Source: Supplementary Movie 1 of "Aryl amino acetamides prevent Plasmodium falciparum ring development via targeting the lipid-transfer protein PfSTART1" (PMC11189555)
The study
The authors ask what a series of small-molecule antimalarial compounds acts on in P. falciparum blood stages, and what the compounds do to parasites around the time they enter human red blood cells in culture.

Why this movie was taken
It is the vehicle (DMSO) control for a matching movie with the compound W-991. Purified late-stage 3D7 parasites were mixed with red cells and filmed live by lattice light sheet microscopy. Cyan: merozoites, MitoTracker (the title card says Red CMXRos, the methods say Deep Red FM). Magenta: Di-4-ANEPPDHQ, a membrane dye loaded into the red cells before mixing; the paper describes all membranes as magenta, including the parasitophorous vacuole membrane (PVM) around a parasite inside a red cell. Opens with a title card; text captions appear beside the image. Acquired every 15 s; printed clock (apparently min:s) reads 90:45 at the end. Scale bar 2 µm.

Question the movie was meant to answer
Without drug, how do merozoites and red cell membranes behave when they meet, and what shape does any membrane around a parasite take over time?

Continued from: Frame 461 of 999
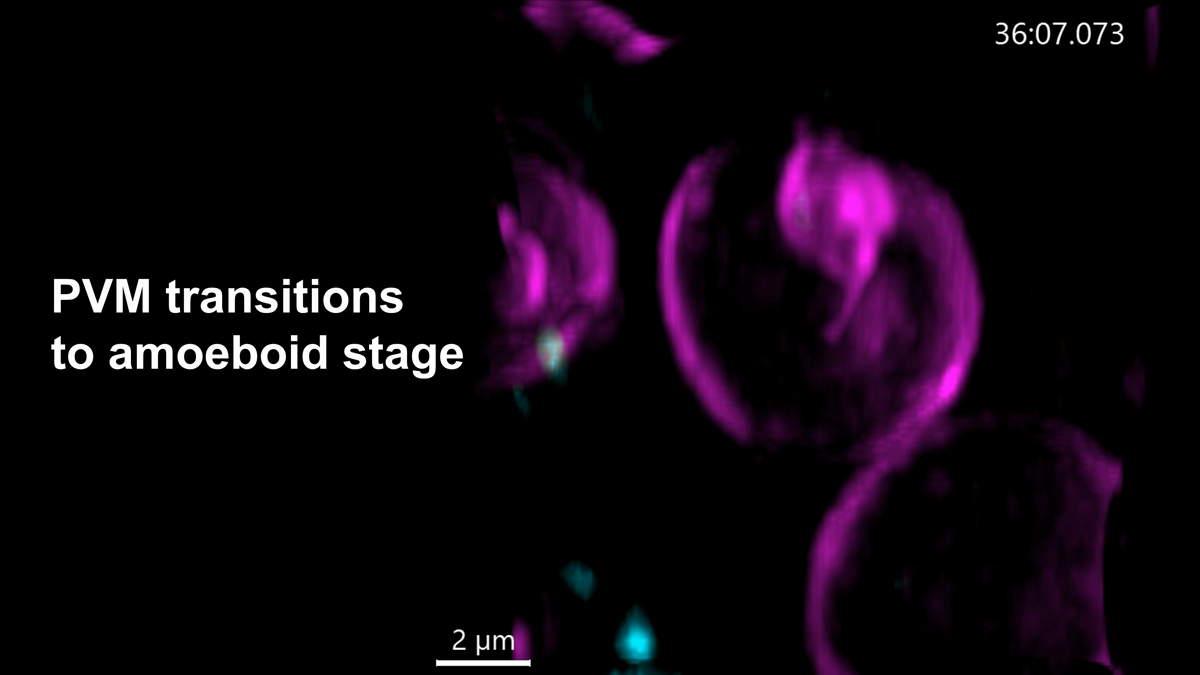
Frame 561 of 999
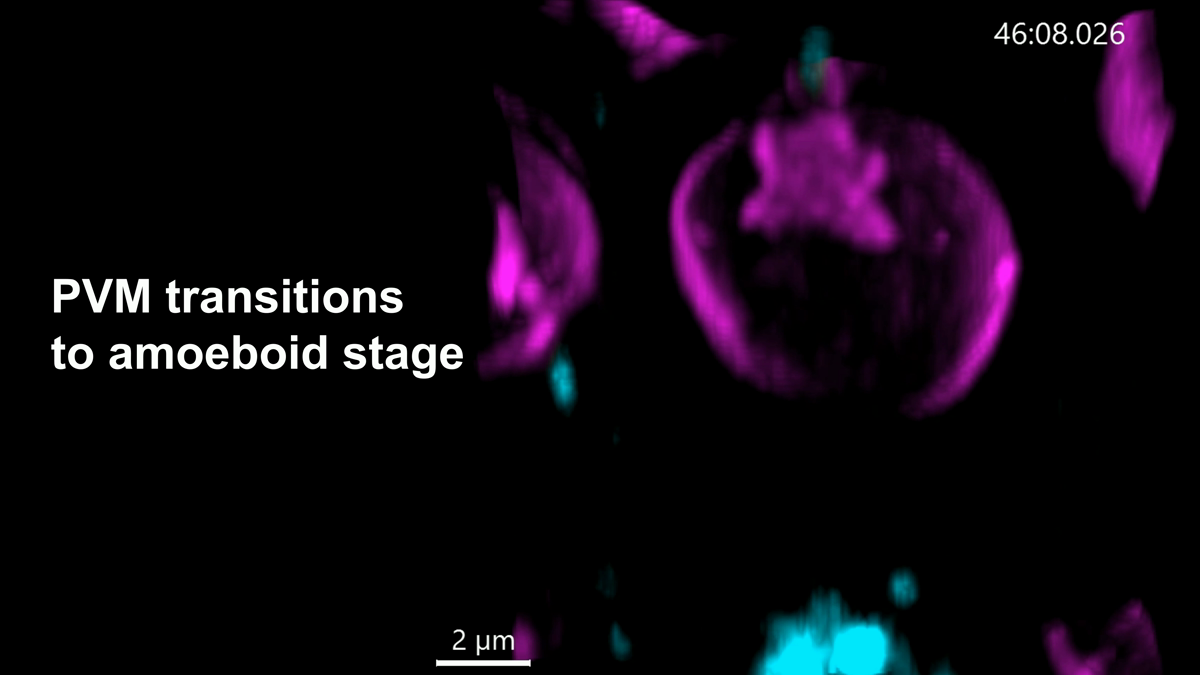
The young parasite shifts from a compact, tailed form to a spread, many-armed one, passing through its most elaborate amoeboid shapes so far. The curved tail shortens by 37:38, and the presumed PVM spreads into an angular, lobed sheet by 39:09. It sends an arm along the host rim around 40:22 to 40:58, splits into finger-like lobes at 44:00 to 44:36, draws back to a tailed barrel at 45:13 to 45:49 and forms a star about 3.3 µm across at 46:08. The host rocks back and forth by roughly 30° during this, judging by its bright rim spot, so turning probably contributes to some views. Yet the barrel becomes a star in one step while the rim spot hardly moves, and the arms change relative to one another, favouring parasite-driven, probably actin-based, motion.

A small membrane dot in the cytoplasm is briefly linked to one arm by a faint strand at 44:36; it may be a thin tubule's tip or a vesicle. A faint MitoTracker speck is last clear in the compartment at 41:16.

Outside, membrane knobs appear at the host edge from 41:16, joined by a MitoTracker-positive body by 46:08. This could be an attached merozoite or debris; entry is not shown. A large MitoTracker-bright mass, perhaps a schizont or clumped merozoites, has also come into view.

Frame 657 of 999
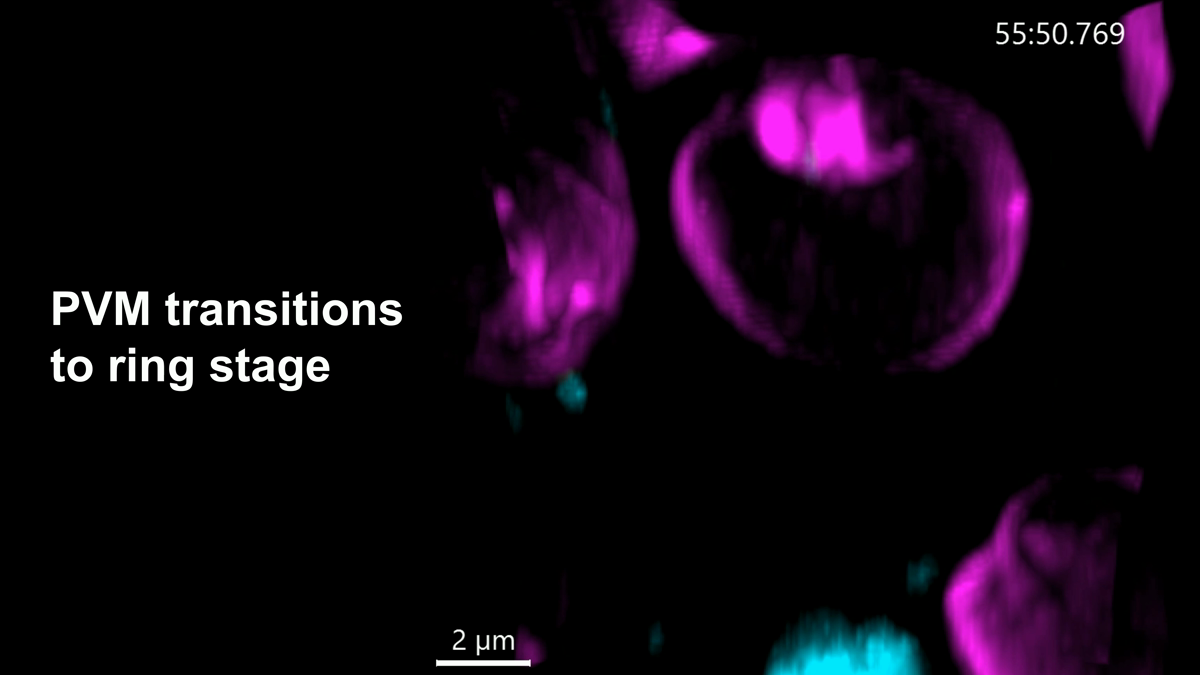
The young parasite withdraws its arms and starts switching between a broad, dim form and a compact, bright one. The star is gone by 47:57, leaving a barrel with a tail. Two intensely Di-4-ANEPPDHQ-bright lobes around a darker cleft then appear at 48:33, 50:22, 53:43 to 54:01 and 55:50; between these the presumed PVM is a dimmer body about 3 µm wide, as at 51:35 and 54:19. The change takes one step each way, so a flattened parasite is probably tipping between face and edge views, or contracting briefly. In other work young parasites convert freely between amoeboid and rounded shapes (PMC12116788). The caption names ring formation, but the lobes alone do not identify a ring: the parasite's first pocket looked the same, and membrane lying along one axis is dim on the red cells too.

Strands at 47:57 to 49:10 reach the earlier cytoplasmic dot, favouring a tubule tip over a free vesicle. Faint MitoTracker reappears beside the cleft at 55:50, so its earlier disappearance was probably not complete loss.

The MitoTracker-positive body leaves the host edge by 47:20, with no entry seen, and the knobs remain. A red cell near the large MitoTracker-bright mass is crumpled into spikes by 47:02 and is rounding up by 55:14. This is probably another echinocytic response; a dim merozoite lies beside it, but no enclosed parasite is visible.

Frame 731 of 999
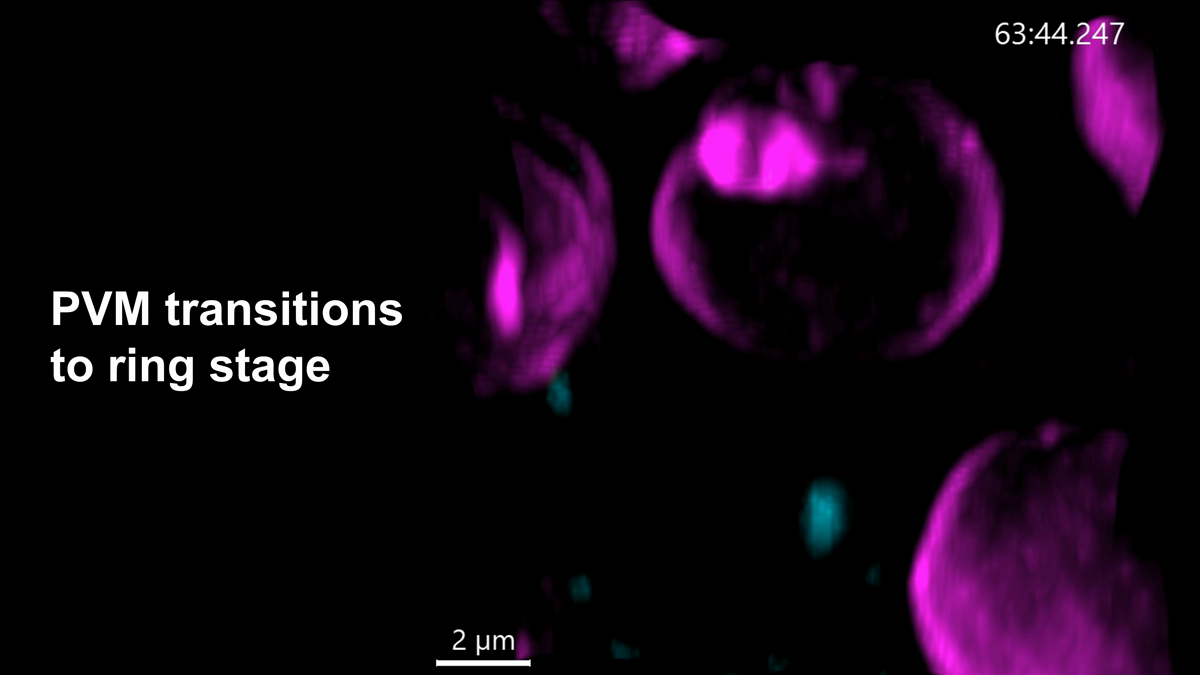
The young parasite largely stops sending out large arms and, after more switching, settles into its compact, two-lobed form. The Di-4-ANEPPDHQ-bright lobes and darker cleft are held, with one dimmer moment, from 55:50 to 58:34. They open into a dimmer body about 2.8 µm across with bright side edges from 58:52 to 60:05, re-form briefly to 60:42, then open again from 61:00 to 62:13, with a straight tail at 61:54. From 62:31 to 63:44 the compact form is continuous. A flat disc or cup tipping in the section could do this; flattening and contraction of the parasite are equally possible. The compact shape now lasts longer, which fits the captioned passage to a ring, but lobes and a cleft are how any small rounded vacuole looks here.

By 63:44 the lobes join along one side of the cleft, in a body about 2.5 by 1.9 µm. The rim spot has now shifted, so host rotation may contribute. The tail varies and thins but persists, so remodelling has slowed rather than stopped. MitoTracker fades from the cleft, and contact near the rim leaves sealing unresolved. The nearby red cell that had crumpled is smooth again by about 56:45, so that response was transient too.

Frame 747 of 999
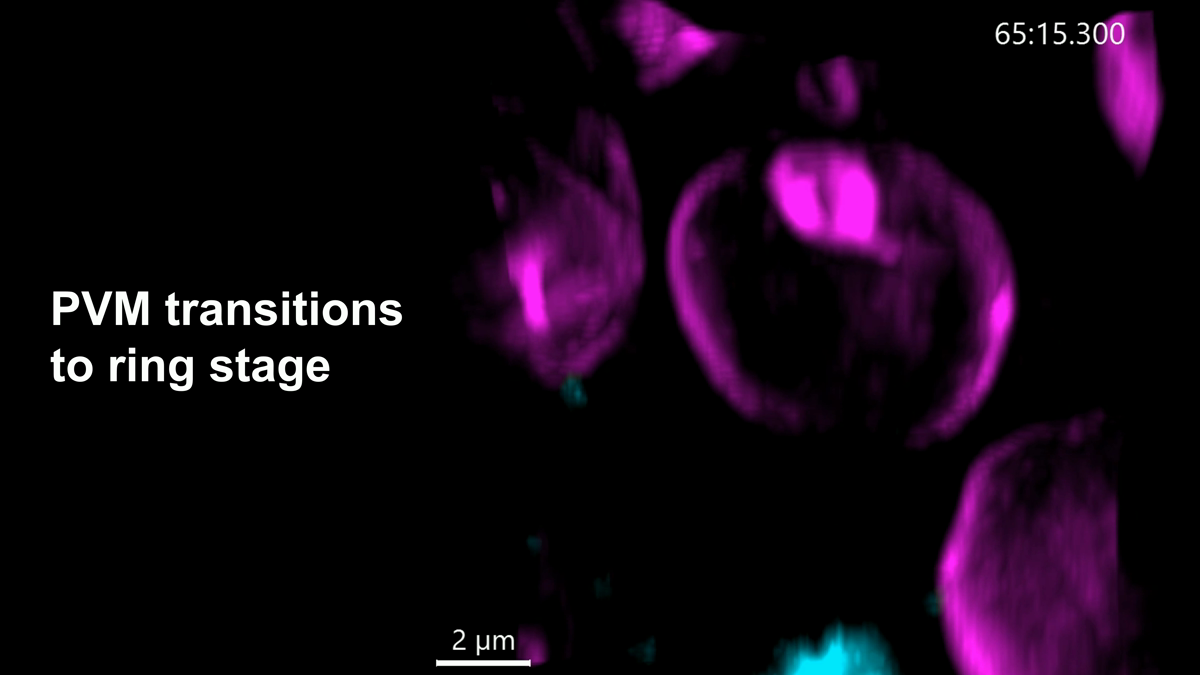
The host cell turns and carries the parasite with it, so the compartment behaves as though lodged against, or attached to, the host membrane. By 64:20 the presumed PVM, its tail and the bright rim spot have all swung the same way, by roughly 30°. Such co-rotation would fit close contact with the cortex or a retained membrane link, so sealing remains unresolved.

The parasite then remodels briefly. Between 64:38 and 64:57, with the rim spot nearly still, one Di-4-ANEPPDHQ-bright lobe runs into a thicker, steeper tail. By 65:15 the two compact lobes and cleft return and the tail is a short stub. This favours a compact resting form with residual, probably actin-driven movement, though the vacuole could be tilting on its own. A trace of MitoTracker may reappear between the lobes.

The membrane knobs at the host edge stay put as the host moves away, leaving a visible gap, so they are probably debris or another cell's membrane rather than host protrusions.

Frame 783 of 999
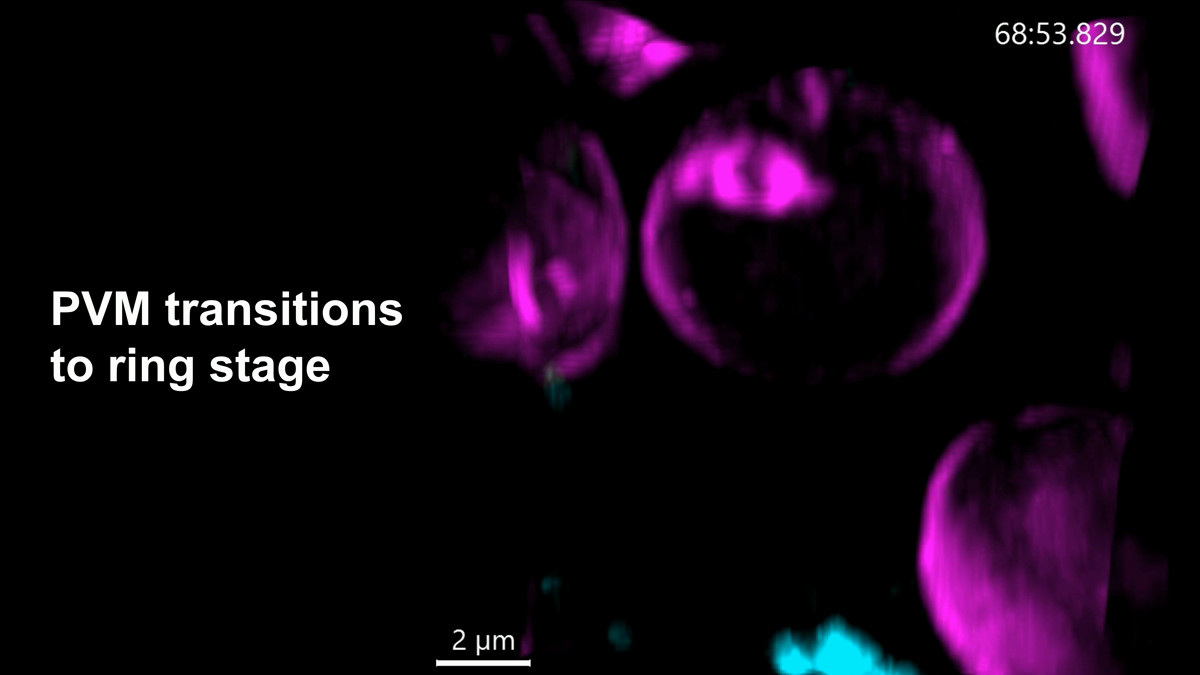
The parasite settles further into its compact form as its host turns back. The presumed PVM keeps its two Di-4-ANEPPDHQ-bright lobes, but from 67:04 they are bridged, and by 68:53 they enclose a dark centre in a profile about 2 µm across. A thick-rimmed disc or cup tipped toward face view would look like this, as would the wall of a small rounded vacuole, so it fits a ring without proving one. Two short projections remain: the tail, now stubby, and a lobe reaching toward the host's side. Remodelling is therefore small, not absent.

The bright rim spot and the compartment both swing roughly 40° together, reversing the previous turn and mostly before 67:04, so the parasite still travels with its host, probably held near the cortex. By 68:53 a gap of about 1 µm separates its main body from the nearest top edge, but the side lobe still approaches the rim, leaving sealing unproven.

The membrane knobs now overlap the host's edge, which weakens my earlier suggestion that they are unrelated debris.

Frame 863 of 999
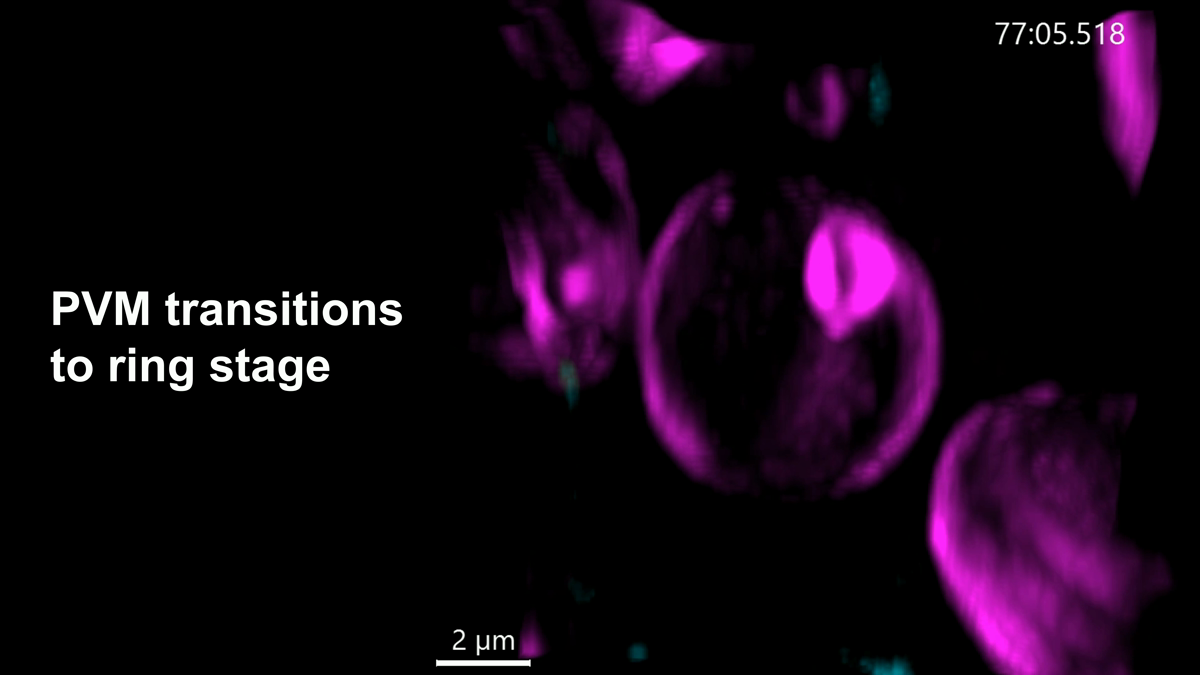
The parasite has largely stopped crawling and holds one compact form, with only small changes at its edge. From 70:24 to 75:34 the presumed PVM keeps two Di-4-ANEPPDHQ-bright lobes around a dark cleft, while the tail remains a stub that sharpens at 74:21 and blunts again. It no longer opens into the broad, dim body seen before, and this stability is better evidence for the captioned ring than the lobes themselves, which any small rounded vacuole would show. A thick-rimmed disc or cup is probable, with actin-driven protrusion wound down.

By 77:05 the compartment is a smoother almond about 2 µm wide, with a narrow cleft, one short point and no separate side lobe. The host turns in the same step, narrowing from about 7 to 6.4 µm across, so this may be a new view rather than retraction. The compartment travels with the host between 68:53 and 70:24 and again at 77:05, when it still abuts the rim, so it is probably held at the cortex. Sealing remains unproven.

The host leaves the membrane knobs behind across a clear gap, restoring my view that they are separate material. No MitoTracker is detectable in the parasite.

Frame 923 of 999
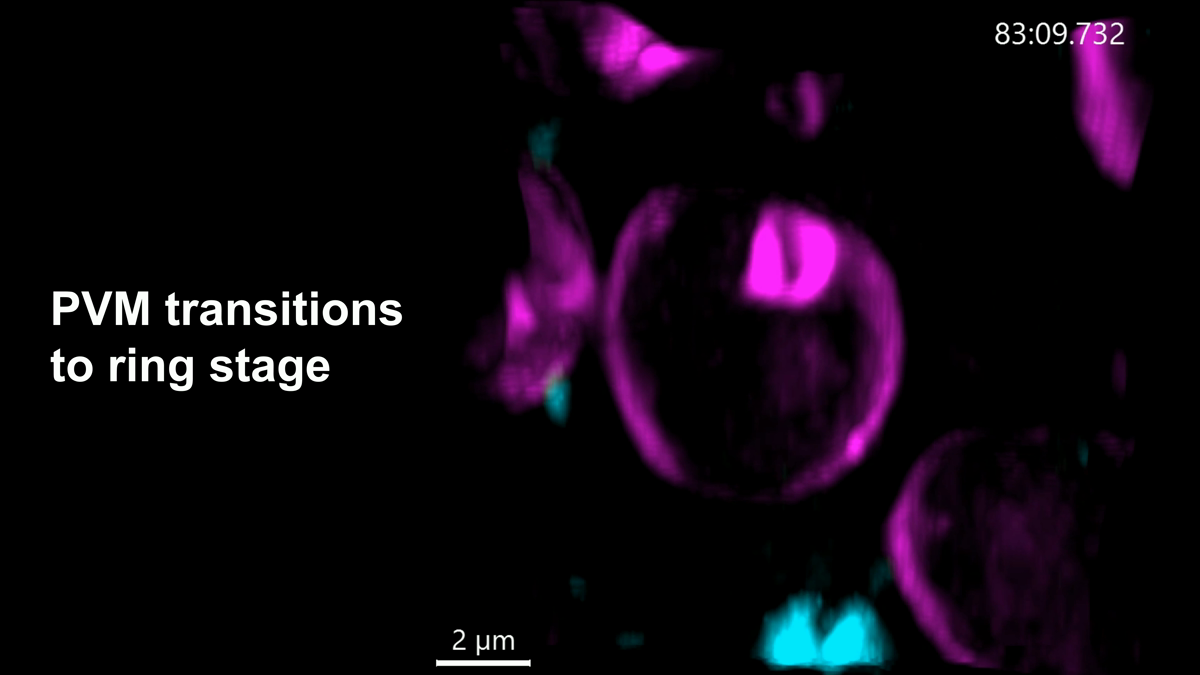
The parasite holds its compact, ring-like form, and its remaining protrusions are small and short-lived. Through 81:02 the stub alternates between a single point and a small foot on one Di-4-ANEPPDHQ-bright lobe. By 81:56 it is gone, and the lobes join in a smooth U around the dark cleft. A short spur then shows on another side of the body at 82:15 to 82:51, and at 83:09 only a blunt corner remains. The presumed PVM shortens from about 2.8 to 2.1 µm while staying about 2 µm wide. Probably a thick-rimmed disc or cup is making its last weak movements, though tilting could hide or reveal a short arm.

The host stays smooth and about 6.3 µm across. Between 81:56 and 83:09 a rim spot and the compartment shift slightly in the same rotational direction, again fitting a parasite held at the cortex. Contact with the rim leaves sealing unproven.

MitoTracker remains undetectable in the parasite, yet a bright pair of bodies outside at 83:09, probably unreleased or clumped merozoites, still carries it.

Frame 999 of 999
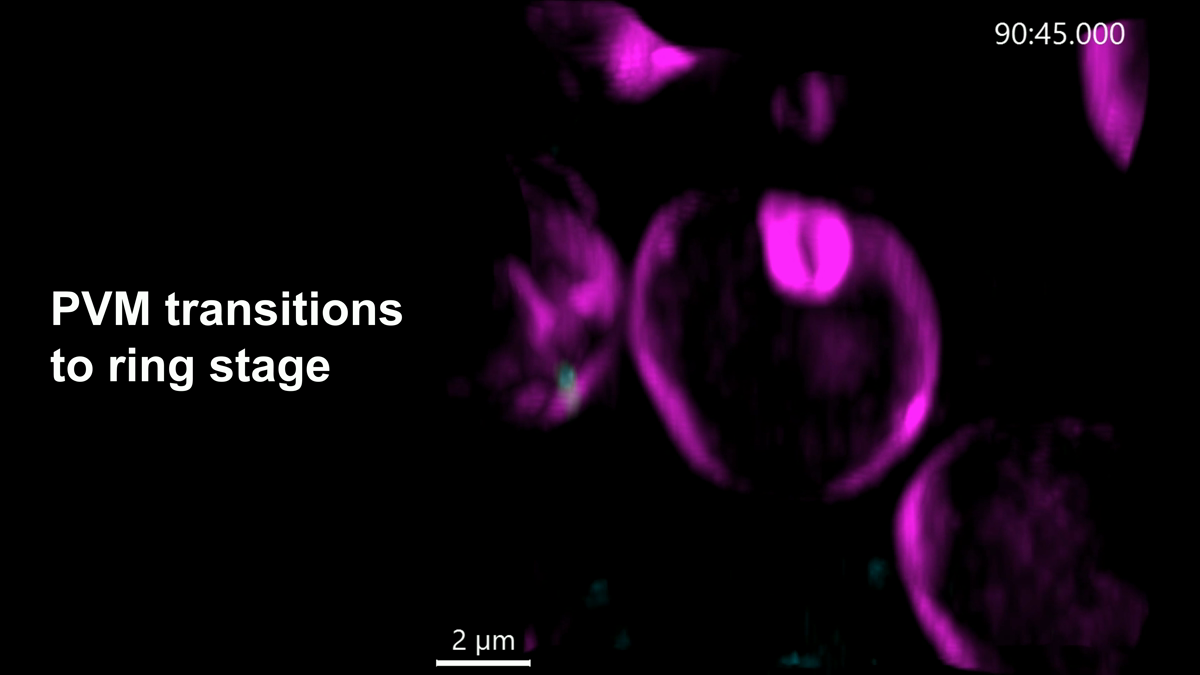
The parasite keeps its ring-like form to the end of the movie, with only a small, reversible protrusion. The last blunt corner rounds off by 84:04, leaving two Di-4-ANEPPDHQ-bright lobes joined in a U around the dark cleft. A short point then grows at the base of the U by 87:42, persists to 90:08 and is gone by 90:45. It is probably residual actin-driven movement, though a tilt of the disc or cup could also expose an edge. The presumed PVM ends about 1.9 by 2.3 µm, still meeting the host rim, so sealing is never demonstrated.

The host stays smooth, turning slightly and tapering at its lower side without spikes. The merozoite that stuck to the neighbouring cell is still at that cell's edge, dim and never enclosed, and the neighbour is still ridged. The external MitoTracker-bright pair disappears, probably by drifting out of view, though loss of potential is possible.

This untreated baseline, from one followed cell, is therefore entry, transient host shrivelling, prolonged amoeboid remodelling, then a compact, ring-like compartment.

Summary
The *P. falciparum* merozoite enters a red cell wrapped in host membrane, then remodels inside that wrapping, the presumed PVM. Free, energised merozoites already surrounded the host when filming began. By 0:36 Di-4-ANEPPDHQ-labelled membrane formed a nearly closed ring around one, and by 0:54 two flanking lobes. By 1:31 its host began shrivelling, and by 1:49 it was spiky while the pocket stayed intact. The host relaxed from about 6:40 and was largely smooth by 8:48. The compartment opened into an angular sheet by 10:55 and cycled through lobed, tailed and compact shapes, reaching a star about 3.3 µm across at 46:08. Parasite actin probably drove these arms once the merozoite's rigid cortex loosened. From 48:33 a compact, two-lobed profile kept alternating with a broad, dim one; from 62:31 it was continuous. Arms shrank to a stub, gone by 81:56 apart from brief small points, and the compartment ended about 2 µm across at 90:45.

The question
Partly answered. Without drug, a merozoite enters, the host transiently shrivels and recovers, and the membrane around the parasite passes from a compact two-lobed pocket (frames 107–201) to a repeatedly changing amoeboid form (209–561). It then alternates between broad and compact (585–717) and stays compact (719–999). The ring identification rests on this lasting compactness and the captions, not on the lobes and cleft. The first pocket shows the same lobes, as does the vacuole captioned spherical in the companion W-991 movie, because membrane along one axis is dim in both recordings. Some broad-compact switches may be changes of view. Entry is only coarsely resolved, and PVM sealing is never shown, because no neck closure is resolved and the compartment keeps meeting the host rim. Other merozoites touched red cells without visible enclosure; one stayed stuck on a neighbour that crumpled. One followed cell cannot give frequencies.

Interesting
First, a thin tail without MitoTracker extends from the compartment into the cytoplasm from about 21:14, varying until about 81 minutes. It could be a pseudopod wrapped in PVM or an empty membrane tubule. Its presence is well supported; its nature is a guess. Co-imaging parasite cytosol and a PVM protein, with and without actin inhibition, would distinguish them.

Second, the compartment turns with its host (about 30° one way by 64:20, then about 40° back, mostly by 67:04) and stays near the rim. It may be held at the cortex or joined by a membrane link. I am moderately sure of co-rotation, but not of a tether. Photobleaching the PVM would test membrane continuity; optical tweezers could test attachment.

Third, a merozoite docks end-on on the neighbouring red cell by 10:55, membrane gathers beneath it, and that cell crumples by 13:03, yet the parasite is still outside at 90:45. This is probably a failed entry that still triggered the host response, as seen when entry is blocked (PMC8206130); I am fairly sure of the sequence, less of the cause. A third red cell crumples by 47:02 and recovers by about 56:45 with no parasite visible inside. Calcium imaging of the contact would show whether the docked parasite injected its secretions. Its MitoTracker fades from about 25 minutes, so the fading in the enclosed parasite is not evidence of a change caused by entry.

